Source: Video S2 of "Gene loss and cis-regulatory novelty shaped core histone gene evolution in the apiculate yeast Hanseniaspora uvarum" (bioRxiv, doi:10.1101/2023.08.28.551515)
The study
The authors compare core histone genes and the DNA sequences that control them across budding yeasts, test H. uvarum histones and promoters in Saccharomyces cerevisiae, and film living H. uvarum, a bipolar budding yeast, to follow its cell cycle and histone levels.

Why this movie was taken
It is part of the basic description of growth and division in untreated cells. The strain carries histone H2A fused to mNeonGreen at its native HTA1 locus; the signal, shown in green, reports H2A in the nucleus. Grey is phase contrast. Cells from a mid-log culture were held on a coated slide in SC medium at 30°C. It is a single panel. Images were taken every 5 min, with fluorescence excitation (531 nm, RFP channel, according to the caption); the printed clock (HH:MM:SS) runs from 00:00:00 to 06:35:00. Scale bar 10 µm.

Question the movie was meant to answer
How do mother cells and their buds grow and divide over successive cell cycles, and how does the H2A signal change in each cell over that time?

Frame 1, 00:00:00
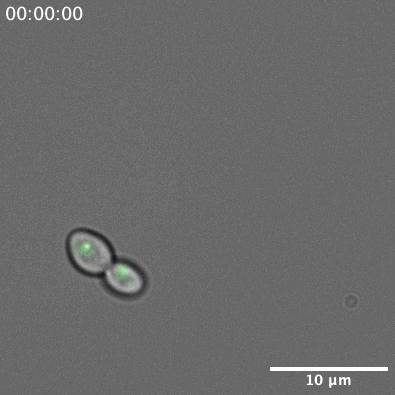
Hanseniaspora uvarum is a lemon-shaped yeast that grows by bipolar budding: a new cell emerges at one end of the mother, enlarges, receives a nucleus through the neck and is then cut off by a septum. Histone H2A pairs with H2B and packs DNA into nucleosomes, so H2A-mNeonGreen marks the chromatin. In budding yeasts generally, most core histone synthesis is tied to S phase, when each cell must double its histones along with its DNA, and mitosis then shares that stock between two nuclei. Because the tag sits at the native HTA1 locus, the nuclear signal should follow this rise and halving, and the movie can test whether it does so in each cell over successive cycles.

The film opens on a pair that has already segregated its chromosomes. The larger cell, probably the mother, and its smaller partner, probably her bud, are joined end to end at a narrow neck, and each holds its own patch of H2A with no chromatin visible between them. Nuclear division is therefore over, but whether the septum is complete cannot be judged here. Neither cell shows a new bud, so both are probably in late mitosis or early G1. The brighter spot in the larger cell's nucleus could be denser chromatin or simply better focus.

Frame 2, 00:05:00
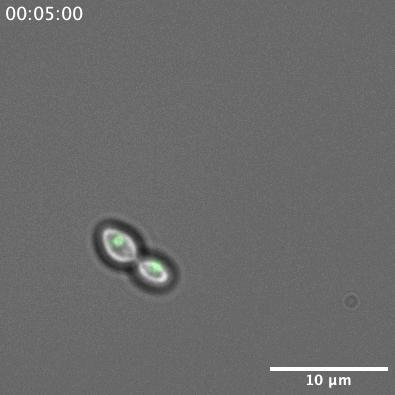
The pair stays between divisions: each cell keeps its own H2A-marked nucleus, no chromatin lies across the neck, and neither free pole has started a bud. Both cells are still attached and have shifted together on the slide without changing their angle, so the junction holds them mechanically. That could be a finished septum with shared wall or a neck still open to cytoplasm.

The smaller cell's nucleus now sits nearer the middle of its cell than before, when it lay closer to the neck. This would fit a nucleus settling after the spindle delivers it and disassembles, but one small shift is weak evidence. Total H2A is nearly level, within about 2% of its starting value in the larger nucleus and 12% in the smaller, so neither cell is visibly making histone. The focus has changed, thickening the dark cell borders and making the cell interiors look smaller, so shrinkage cannot be inferred. The earlier bright spot in the larger cell's nucleus is less distinct, which favours focus over a lasting block of dense chromatin.

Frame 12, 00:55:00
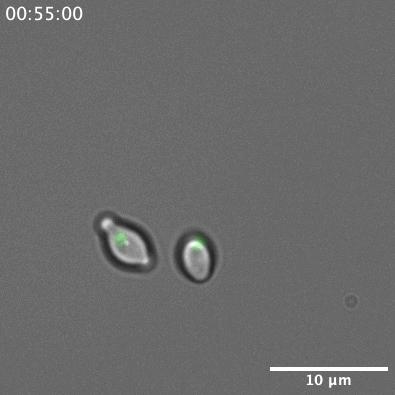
The pair has finished cytokinesis, and the larger cell has started a new cycle. The smaller cell swung out of line and out of focus by 00:20, still touching its partner, and lay free by 00:35. The rigid junction therefore became a hinge before it parted, as expected if wall enzymes were digesting a completed septum.

The larger cell then built a bud at the pole opposite the old junction, visible as a small knob by 00:50-00:55 after a slight tip at 00:40-00:45. This alternation of poles is bipolar budding. Its H2A-marked nucleus moved toward that pole by 00:45, probably drawn by microtubules reaching the polarized cortex, although the spindle is unlabelled. The smaller cell remains unbudded, which supports its being the daughter and probably needing more G1 growth.

Budding has begun without new histone: the mother's total H2A stays flat, varying by 10-15% around its starting level, and the daughter's is flat too. In S. cerevisiae histone synthesis starts close to bud emergence, so here either S phase comes later or its histone supply lags behind. The daughter's nucleus now lies at one end of her cell, so the earlier centring did not last.

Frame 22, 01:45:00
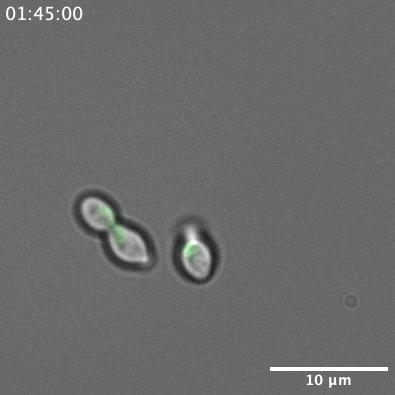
The mother has carried her second cycle through to nuclear division. Her bud swelled from a knob to nearly her own size while her body hardly changed, so new wall and membrane were directed into the bud. Her H2A-marked nucleus moved up to the neck by 01:20 and was compact and bright there at 01:35. By 01:45 chromatin lies on both sides of the neck, one patch in the bud and one in the mother. Anaphase therefore fell within about ten minutes, some 50-55 minutes after the bud became visible, and was probably driven by an elongating spindle through the neck.

Her histone stock doubled just before this. Total H2A in her nucleus stayed level until 01:20, then climbed to about twice that by 01:35-01:40, beginning roughly 35 minutes after bud emergence. Because the total rose, not only the peak, compaction alone cannot explain it, and the two dimmer patches at 01:45 share that doubled stock. This fits an S phase placed late in bud growth, although DNA is not measured here.

The daughter began budding by about 01:30-01:35, roughly 40 minutes after her mother, supporting a longer G1; her H2A has barely risen yet. Her bud emerges at the pole where her nucleus already lay, but it is out of focus, so it may have started earlier.

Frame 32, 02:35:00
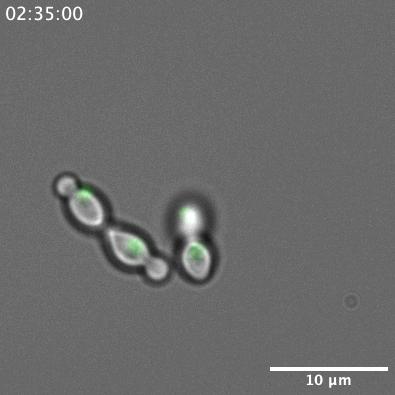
The mother and her second daughter have both begun another cycle while still joined end to end. After anaphase their H2A-marked nuclei left the neck by 01:50, each holding about half the pre-division total, and by 02:15 each cell had a bud at its outer pole. The mother has returned to the pole where her first daughter was attached, so she now shows true alternation of poles. Separate buds suggest that a septum already divides the pair, with wall digestion lagging behind. The new buds hold no visible chromatin, and H2A in the two parents stays level through 02:30, with only a small rise at 02:35.

This daughter budded within the same five to ten minutes as her mother, so a long daughter G1 is not fixed. She was born nearly mother-sized, which would fit a size requirement for budding, although Hanseniaspora genomes lack WHI5, the size-linked brake on G1 exit in S. cerevisiae (PMC6528967).

The first daughter's nucleus sat at the neck from about 02:00, and its total H2A rose about 2.5-fold between 01:55 and 02:25. That is some 35-40 minutes behind her mother's rise, so her lag is real and not just a bud hidden by focus. By 02:35 the chromatin was split between mother and bud, about an hour after budding, although her bud is out of focus.

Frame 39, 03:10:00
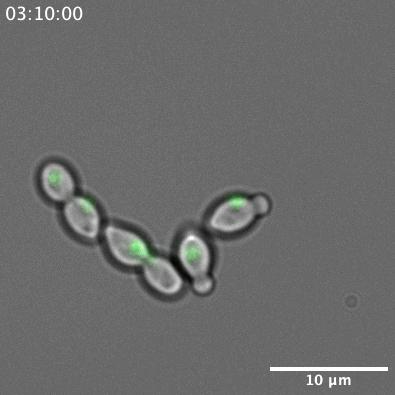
The second daughter has divided her nucleus while the mother is still threading hers through the neck. In both cells the H2A-marked nucleus held near the neck as the bud enlarged, and its total signal grew. The second daughter's roughly doubled, mostly from 02:50 to 03:05, some 35-50 minutes after budding. The mother's began rising about ten minutes sooner and reached about 2.5 times its starting level by 03:00-03:10. A rising total means histone accumulation before mitosis and not only compaction. By 03:10 the second daughter has one patch in her bud and one left behind, each with about 40% of her 03:05 total, about 55 minutes after budding. The mother's chromatin has tapered into the neck since 03:05 without a separate patch in her bud, so her nucleus is probably entering or beginning anaphase.

The first daughter and her own nearly full-sized bud swung apart like a hinge from 02:50, and by 03:00 both were budding at the poles away from their junction, about 25 minutes after nuclear division. Neither shows an H2A rise yet. The first daughter thus alternates poles too, and the newborn again starts in step with its mother.

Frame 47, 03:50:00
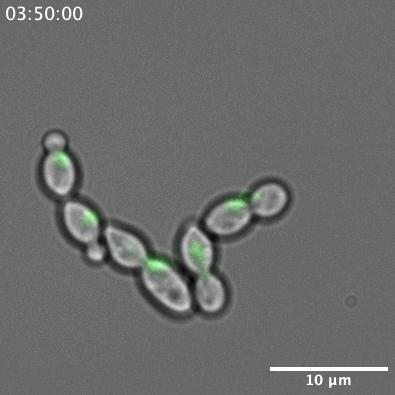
The lineage has lost its synchrony because the mother's mitosis has stalled or gone off pattern while her relatives keep cycling. From 03:15 to 03:30 her H2A-marked chromatin passed through the neck, and since then nearly all of it has sat in the bud beside the neck, with only a faint haze behind. Her earlier nuclear division gave two clear patches within about ten minutes, so the 03:10 reading of beginning anaphase now looks doubtful. Her total H2A has not been halved; it crept up to about three times its level at budding and stays in one mass. An undivided nucleus has therefore probably slipped into the bud, perhaps through misplaced spindle pulling. The surplus could mean histone made through the delay or extra DNA. The bud keeps growing and now exceeds her in size, while neither cell rebuds, as expected if mitotic exit is delayed.

The second daughter and her former bud both budded by 03:35, some 25 minutes after nuclear division, she at the pole facing the mother. The first daughter and her former bud roughly doubled their H2A, starting about 20 minutes after budding, and now have chromatin entering their necks, about 50 minutes after budding, matching earlier cycles.

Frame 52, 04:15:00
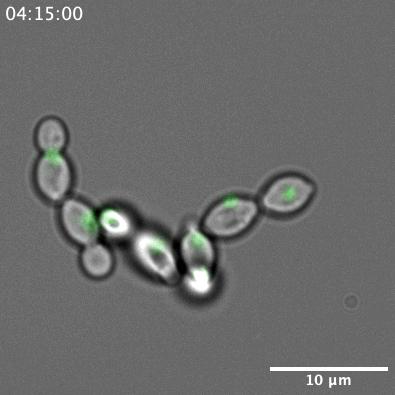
The mother's mitosis was delayed but not lost. By 03:55 her single bright H2A mass in the bud had become two dimmer patches, one well inside each cell, about 100 minutes after budding against roughly 50-60 in her relatives. The undivided nucleus had therefore probably slipped into the bud, and a late anaphase sent one set back through the neck. The two patches hold equal H2A, about 12 units each against 9-10 in relatives that have just divided, so the surplus was shared evenly. The movie cannot show what held her: H. uvarum's lineage lacks the spindle-assembly checkpoint genes MAD1 and MAD2 (PMC6528967; PMC6974558), so a checkpoint on spindle position, or slow repositioning itself, is the better guess.

The first daughter and her former bud also divided their nuclei by 03:55, some 55 minutes after budding. Their partners then hinged or moved apart, and by 04:15 pointed outer poles hint at new bud sites. The mother and several neighbours tip out of plane, so their phase-bright look is defocus, not evidence of death.

The second daughter and her former bud keep enlarging their buds. The former bud's chromatin has now reached the neck, 40 minutes after budding; hers is still beside it.

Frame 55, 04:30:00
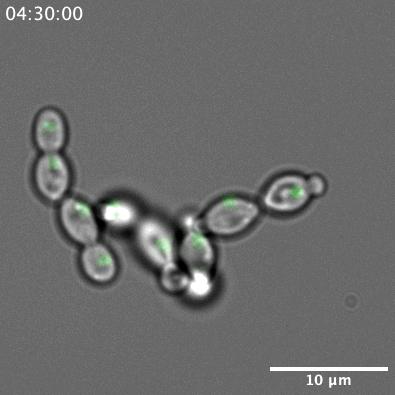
The second daughter and her former bud have both divided their nuclei, on the usual schedule. Her H2A-marked chromatin was still one mass near the neck at 04:20. By 04:25 it was two patches, one just inside the bud and one toward her opposite end, so separation took about five minutes. Her former bud's chromatin reached the neck first but split later, spanning it at 04:25 and parting by 04:30. Time at the neck therefore does not set anaphase timing. Both split 50-55 minutes after budding. Undivided nuclei elsewhere also look about a quarter dimmer at 04:30, so not all of the dimming in that frame is partition.

The mother's former bud has started a bud at her outer pole, clear by 04:20, some 25 minutes after the delayed nuclear division. Her normal re-entry suggests she inherited a workable chromosome set; the mother is too defocused to judge. In the first daughter's branch, two pointed poles have become buds, and the nucleus of the outermost cell has shifted toward its bud. Two other cells in that branch show no clear bud, so synchrony within pairs is loosening.

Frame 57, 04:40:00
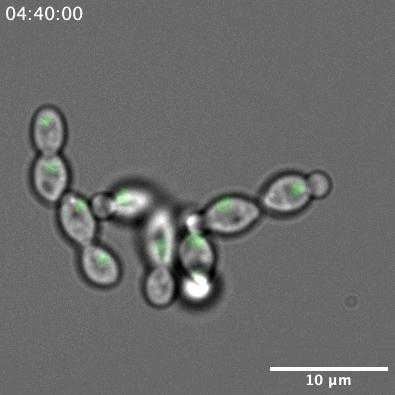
The mother has re-entered the cycle after her delayed mitosis, so that delay did not end her ability to divide. A round bud is distinct by 04:35 at her pole facing the second daughter, and her H2A patch lies beside its base. It may have begun earlier, hidden by defocus. She has thus returned to the pole used two buds ago, continuing her alternation.

Her former bud is expanding a bud quickly, while her own H2A stays in her body, drawn out along the axis near the neck. This looks like a nucleus being positioned before mitosis, probably by microtubules, rather than anaphase. The outermost cell of the first daughter's branch also enlarges her bud with chromatin held beside the neck, but her inner neighbour still has no clear bud of its own.

The second daughter's group shows no buds yet, 10-15 minutes after nuclear division, as expected for early G1 given the roughly 25-minute gap seen before. Their H2A patches remain separate and show no convincing rise.

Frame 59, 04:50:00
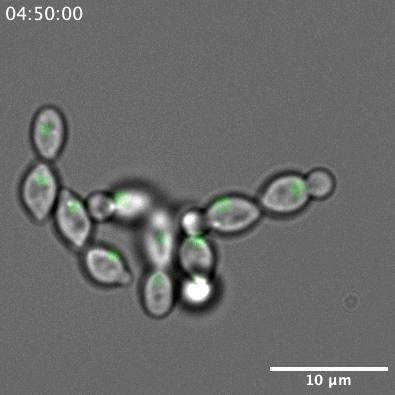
The mother's former bud has divided her nucleus, the first mitosis she has run alone since her delayed birth. At 04:45 her H2A was still one drawn-out mass in her body. By 04:50 a smaller, dimmer patch remains there and another sits just inside her bud, so anaphase took no more than about five minutes. Only 30 minutes have passed since her bud was clear, against the usual 50-55. Either defocus hid an earlier bud, or a cell born large and late moved faster to mitosis.

The second daughter's group has left early G1. Both pairs have hinged at their junctions, consistent with wall digestion, and the cells now taper to points at their poles. One cell shows a tip at 04:45 that becomes a distinct knob by 04:50, 20-25 minutes after nuclear division, as in earlier cycles. Her H2A lies along her side without a clear rise.

The mother's bud and two buds in the first daughter's branch enlarge while their parents' H2A stays near the necks, as expected before mitosis.

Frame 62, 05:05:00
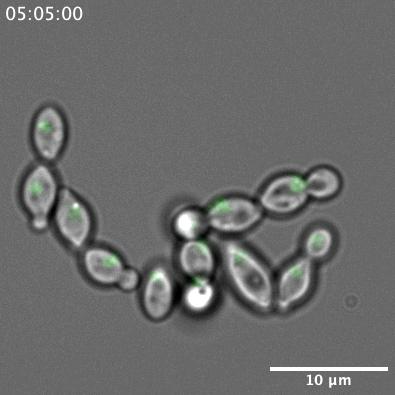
The mother has completed another nuclear division. Her H2A was stretched and faint at the neck at 05:00, and by 05:05 separate patches lie in her and her bud, about 30 minutes after the bud became distinct; defocus probably hid an earlier start. Between 05:00 and 05:05, what is most likely the mother, her bud and her long former bud swung away together, leaving the former bud's own daughter behind. That junction therefore parted within 15 minutes of anaphase, probably by wall digestion aided by strain from crowding. Their sharper outlines support tilt, not death, as the cause of their earlier brightness.

In the first daughter's branch, one cell's chromatin spanned the neck at 05:00; a dimmer patch remains in her and a faint one seems to lie in her bud, so she has probably divided. The outermost cell's H2A is still one mass at the neck.

In the second daughter's group, the first new bud has enlarged and another cell has formed a knob by 05:00, away from its junction, while two remain unbudded. Synchrony is loosening there too.

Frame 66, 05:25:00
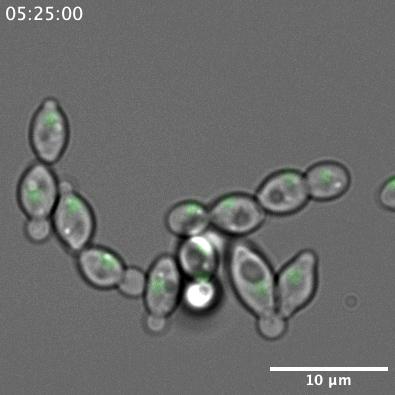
The lineage is now mostly passing from mitosis into new budding. The outermost cell in the first daughter's branch held its H2A at the neck through 05:15. By 05:20 dimmer patches lay in her and her bud, about an hour after budding. Her inner neighbour's H2A fell by at least half between 05:05 and 05:10 and stayed low while other nuclei looked brighter, so she has probably divided too, into a bud hidden out of plane.

The mother's former bud and the daughter it left behind both budded by about 05:15, some 25 minutes after their shared nuclear division. The former bud uses the pole beside the mother, opposite her last bud. Her nucleus crossed the cell toward that site as the knob formed, supporting polarity cues acting through microtubules, which are unlabelled.

The mother's bud had detached by 05:25, about 20 minutes after anaphase; the cell newly seen at the edge is probably this daughter.

All four cells in the second daughter's group are now budding, but in each end-to-end pair one started roughly 25 minutes late. In one pair the late cell is the newborn; in the other it is the second daughter herself, whose newborn budded first. A longer newborn G1 therefore cannot explain the spread. In the first daughter's branch, a phase-bright rounded cell has come into focus with an intact H2A patch, again indicating tilt.

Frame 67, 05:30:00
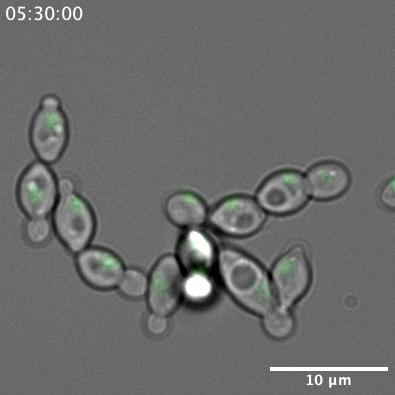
The lineage is mainly in bud growth, with H2A still in the parent cells, as expected between bud emergence and mitosis. In the second daughter's group, the outermost cell's tip has become a distinct knob within five minutes, and her nucleus already lies on that side of her cell. No chromatin is visible in any of the group's four buds.

In the first daughter's branch, the rounded cell has swung clear of the cell it abutted end to end. She is probably the first daughter's own bud, which grew from that cell's free pole and received H2A around 05:05-05:10, so she is parting 20-25 minutes after nuclear division, consistent with wall digestion at a completed septum. The neighbour's freed pole now looks pointed. The pair that split at 05:20 stays aligned.

The bud between the mother and her former bud has enlarged, but the mother's tapered pole now overlaps its base, so assigning it to the former bud is less certain than I implied. The former bud's H2A is pressed toward that bud's base, beside a large round compartment, probably the vacuole. The phase-bright pair has tilted again; H2A at its junction cannot be staged. No nucleus shows a convincing histone rise within these five minutes.

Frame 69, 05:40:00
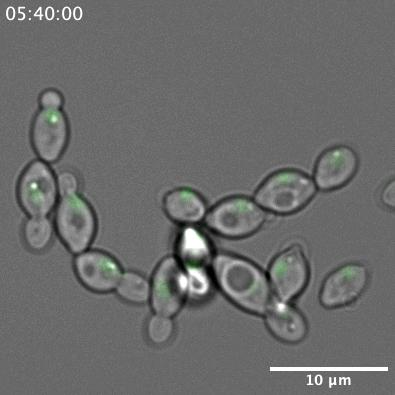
The first daughter's branch is moving from separation into new budding. Her outermost pair stayed aligned through 05:35 but had hinged by 05:40, about 20 minutes after nuclear division, consistent with wall digestion at a completed septum. The next cell inward, which probably divided around 05:10, now shows a tiny knob beside her junction. Her H2A-marked nucleus had shifted toward that pole by 05:35, so nuclear repositioning again seems to precede visible budding, probably through microtubules reaching a polarized cortex.

The second daughter's group enlarges all four buds while clear H2A patches remain in the parents. The outermost nucleus now lies at its bud's base; a phase-bright granule overlies it, while its H2A total is unchanged.

The mother's former bud is probably dividing her nucleus. Her H2A fell by more than half between 05:35 and 05:40 as a new patch appeared at the base of the bud between her and the mother, about 25 minutes after that bud became visible. The mother's own patch hardly changed, which assigns the bud to the former bud. A phase-bright spot has also appeared at the mother's pole there, possibly a bud of hers tipped out of plane. An unbudded cell with one H2A patch has tipped flat nearby; its ancestry is unknown, so its arrival is not a birth.

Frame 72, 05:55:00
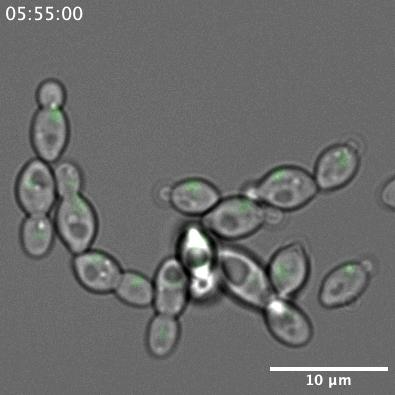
Nuclear division is sweeping through the second daughter's group, in the order its cells budded. Two cells have H2A patches in both body and bud by 05:45, 45-55 minutes after the group's first two knobs appeared. The later starters lag: one has chromatin stretched through her neck with a faint patch in the bud at 05:55, probably anaphase, while the outermost cell's nucleus has advanced into the neck but not divided. Staggered budding thus carries through to staggered mitosis.

The cell beside the phase-bright pair, probably the daughter the mother's former bud left behind, has H2A at her neck by 05:50. By 05:55 a patch lies in her bud and a faint remnant beside her vacuole. The former bud has finished her own division: from 05:45 her bud holds a discrete patch well inside it. The mother keeps her single patch, and the phase-bright body at her pole has grown, as a bud of hers lying out of plane would.

In the first daughter's branch, the outermost pair shows small knobs by 05:50-05:55, 30-35 minutes after nuclear division. The rounded cell that swung away also buds, at her far end, about 10 minutes after the neighbour she had abutted. The cell of unknown ancestry buds too, so it was in G1.

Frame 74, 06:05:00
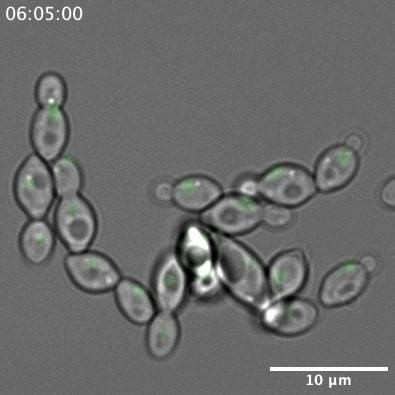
The second daughter's group is moving from mitosis into separation. The cell in anaphase at 05:55 has finished: by 06:00 its H2A formed separate patches in body and bud, and by 06:05 the bud's patch lay near its far end, as if carried by the last spindle elongation. The two pairs that divided by 05:45 have narrowed at their junctions, and one had hinged by 06:00, again 15-20 minutes after anaphase. The outermost cell's H2A is still one mass at the neck.

The former bud's newborn, beside the mother, swung at its junction by 06:00 with a discrete H2A patch, about 20 minutes after chromatin first appeared in it. The mother still holds one undivided patch, now nearer the pole with the phase-bright body, which fits a nucleus approaching a neck. Overlap with the newborn hides that neck.

In the first daughter's branch all four buds enlarge with H2A still in the parents. The leftward-budding cell's nucleus drifts toward its bud after emergence, so nuclear movement need not precede budding.

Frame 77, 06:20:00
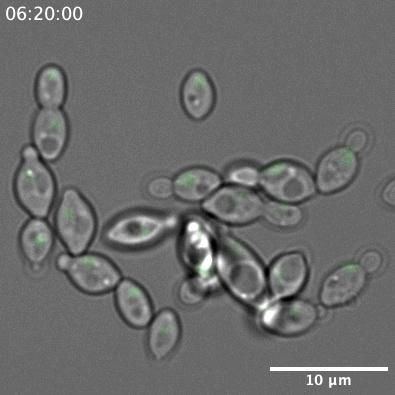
The second daughter's group is completing one cycle and opening the next. The outermost cell kept one H2A mass at her neck through 06:10. By 06:15 dimmer patches lay in her and her bud, so anaphase took five minutes or less, 45-50 minutes after budding. Her neighbour's newborn, formed in the mitosis finished by 06:00, was hinging at 06:15 and had gone by 06:20. The free cell with one H2A patch is probably this newborn, released by wall digestion. In the pairs that divided by 05:45, two cells formed knobs at 06:15-06:20, and a third shows a slight tip.

The mother has probably divided again. At 06:10 her patch dropped to well under half while H2A appeared at the base of the phase-bright body on her pole, about 35 minutes after that body was first seen; it is therefore most likely her bud, out of plane.

The cell beside the phase-bright pair parted from her daughter by 06:10. The horizontal budding cell is probably the same one, reoriented, which would put budding 25 minutes after anaphase. The former bud's newborn shows a tiny knob at her free end, and a bud emerges beside the phase-bright pair, so cells there are still cycling.

In the first daughter's branch, one parent's H2A spread and dimmed at 06:15, and by 06:20 a faint patch lies in her bud as well as in her, so she has probably divided. The other parents keep undivided H2A.

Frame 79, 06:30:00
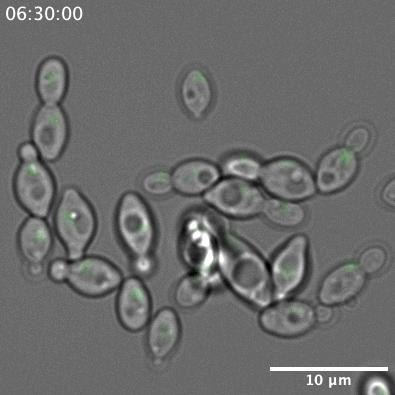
The colony is dividing nuclei in the first daughter's branch while the second daughter's group starts new buds. The leftward-budding cell held one broad H2A patch in her body through 06:25. By 06:30 a faint patch lies in her bud and a weaker one remains in her, so she probably completed anaphase within five minutes, about 40 minutes after budding. Her neighbour below keeps faint H2A in both body and bud, as expected after division. The two outer cells still hold undivided H2A at their necks, probably before anaphase.

In the second daughter's group, two knobs have enlarged and two slight tips have become knobs. The freed cell's pole has sharpened into a probable bud site by 06:25-06:30; if she is the newborn from 06:00, that is another 25-30 minute gap.

The mother has probably shed her latest daughter. The phase-bright body at her pole, which carried H2A, swung at 06:25 and was gone by 06:30, about 20 minutes after H2A entered it. Its departure leaves the former bud's newborn in clear view, with her H2A intact and her knob now a clear bud.

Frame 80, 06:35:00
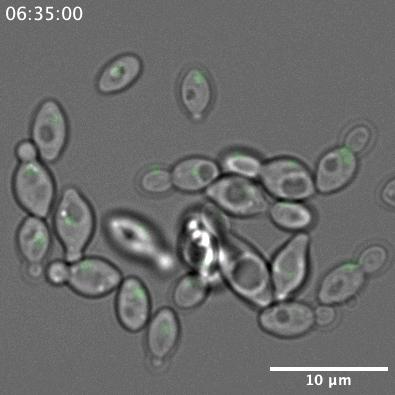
The colony ends with its cells spread across the cycle, and the main events here are separations. In the second daughter's group, the newborn from the outermost cell's division at 06:15 has come free about 20 minutes after anaphase, carrying one H2A patch and no bud. This is the usual delay, consistent with septum completion followed by wall digestion. The earlier freed cell's pointed pole is now a distinct small knob.

In the first daughter's branch, the leftward-budding cell has a compact H2A patch beside her vacuole and another in her bud, confirming anaphase. Her lower neighbour's bud has swung at its junction and tipped out of focus, 15-20 minutes after nuclear division. The two outer cells still hold undivided H2A at their necks.

Across the movie, chromatin repeatedly passes to both cells as dimmer patches. In the first four hours the total H2A per nucleus can be followed: it stays level as the bud emerges, roughly doubles before anaphase and is then shared. By the end, nuclei are so faint, with freshly divided ones at about a third of their level near 03:55, that this rise can no longer be measured reliably.

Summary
*Hanseniaspora uvarum* grows by directing new wall into a bud at a cell pole, dividing its nucleus across the neck, and then separating the two cells. One pair with already divided nuclei at 00:00 became a colony of just over twenty cells by 06:35, besides buds and any that drifted away. The mother budded by 00:55, divided her nucleus by 01:45, and budded at her other pole by 02:15. In most cycles, anaphase came 45-60 minutes after budding and took 5-10 minutes. New buds usually followed about 25 minutes later, giving cycles of roughly 75-90 minutes. Many partners hinged apart 15-25 minutes after anaphase, probably as wall enzymes digested a completed septum.

H2A-marked chromatin moved to the neck, its total roughly doubled, and it then split into two dimmer patches. The mother's third mitosis was exceptional: most of her chromatin sat in the bud from 03:30, and two patches appeared only at 03:55. She budded again by 04:35 and divided at 05:05 and probably 06:10. Early synchrony between relatives loosened as the colony grew.

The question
The movie answers the question well for the first four hours and partly after that. Growth and division are clear: buds emerge at poles, enlarge to near-mother size, receive chromatin and separate. Poles alternate in several cells that could be followed (00:55, 02:15, 03:00). Nuclear division shows best at 01:35-01:45, 03:05-03:10 and 04:20-04:30.

Total H2A per nucleus is level through bud emergence, starts to rise about 20-40 minutes later, reaches about twice its G1 level just before anaphase, and is then shared between the two nuclei. This is seen in the mother (01:20-01:40), the first daughter (01:55-02:25, about 2.5-fold), the second daughter (02:50-03:05) and the first daughter's pair (03:20-03:50). Compaction cannot raise a total. DNA is not labelled, so S phase itself is inferred. Later, whole-frame brightness changes, tilt, overlap and fading, possibly bleaching, prevent following the level in every cell; newly divided nuclei fall to about a third of their 03:55 level by the end.

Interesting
1. An undivided nucleus apparently entered the bud before a late anaphase (03:15-03:55), with about three times its G1 H2A instead of two. Its lineage lacks *MAD1* and *MAD2* (PMC6528967; PMC6974558), so a spindle-position delay is likelier than the usual assembly checkpoint. I am fairly sure of the displacement and unsure of the cause or whether DNA was over-replicated. Z-stacks with labelled tubulin and spindle poles, plus a DNA stain, would test this.

2. Newborns often rebudded with their mothers (02:15, 03:00, 03:35), whereas the first daughter lagged by 40 minutes in both budding and histone rise. Later pairs diverged by about 25 minutes, but in one the mother was the late cell. In the study's phase-only movie of the strain, partners rebudded within about 5 minutes and cycles took about an hour, so light exposure may lengthen cycles here. Near-equal size at birth, and the loss of *WHI5* (PMC6528967), could remove the daughter G1 delay. Birth volume could be measured against time to budding across many lineages, with a G1 marker.

3. Large round compartments, probably vacuoles, become conspicuous in older cells from about 04:00-05:05. Similar ones appear in the phase-only movie, so light stress is not required. Age, nutrient change or changed focus could explain their prominence. I am unsure. A vacuole dye and fresh medium flow would separate these.

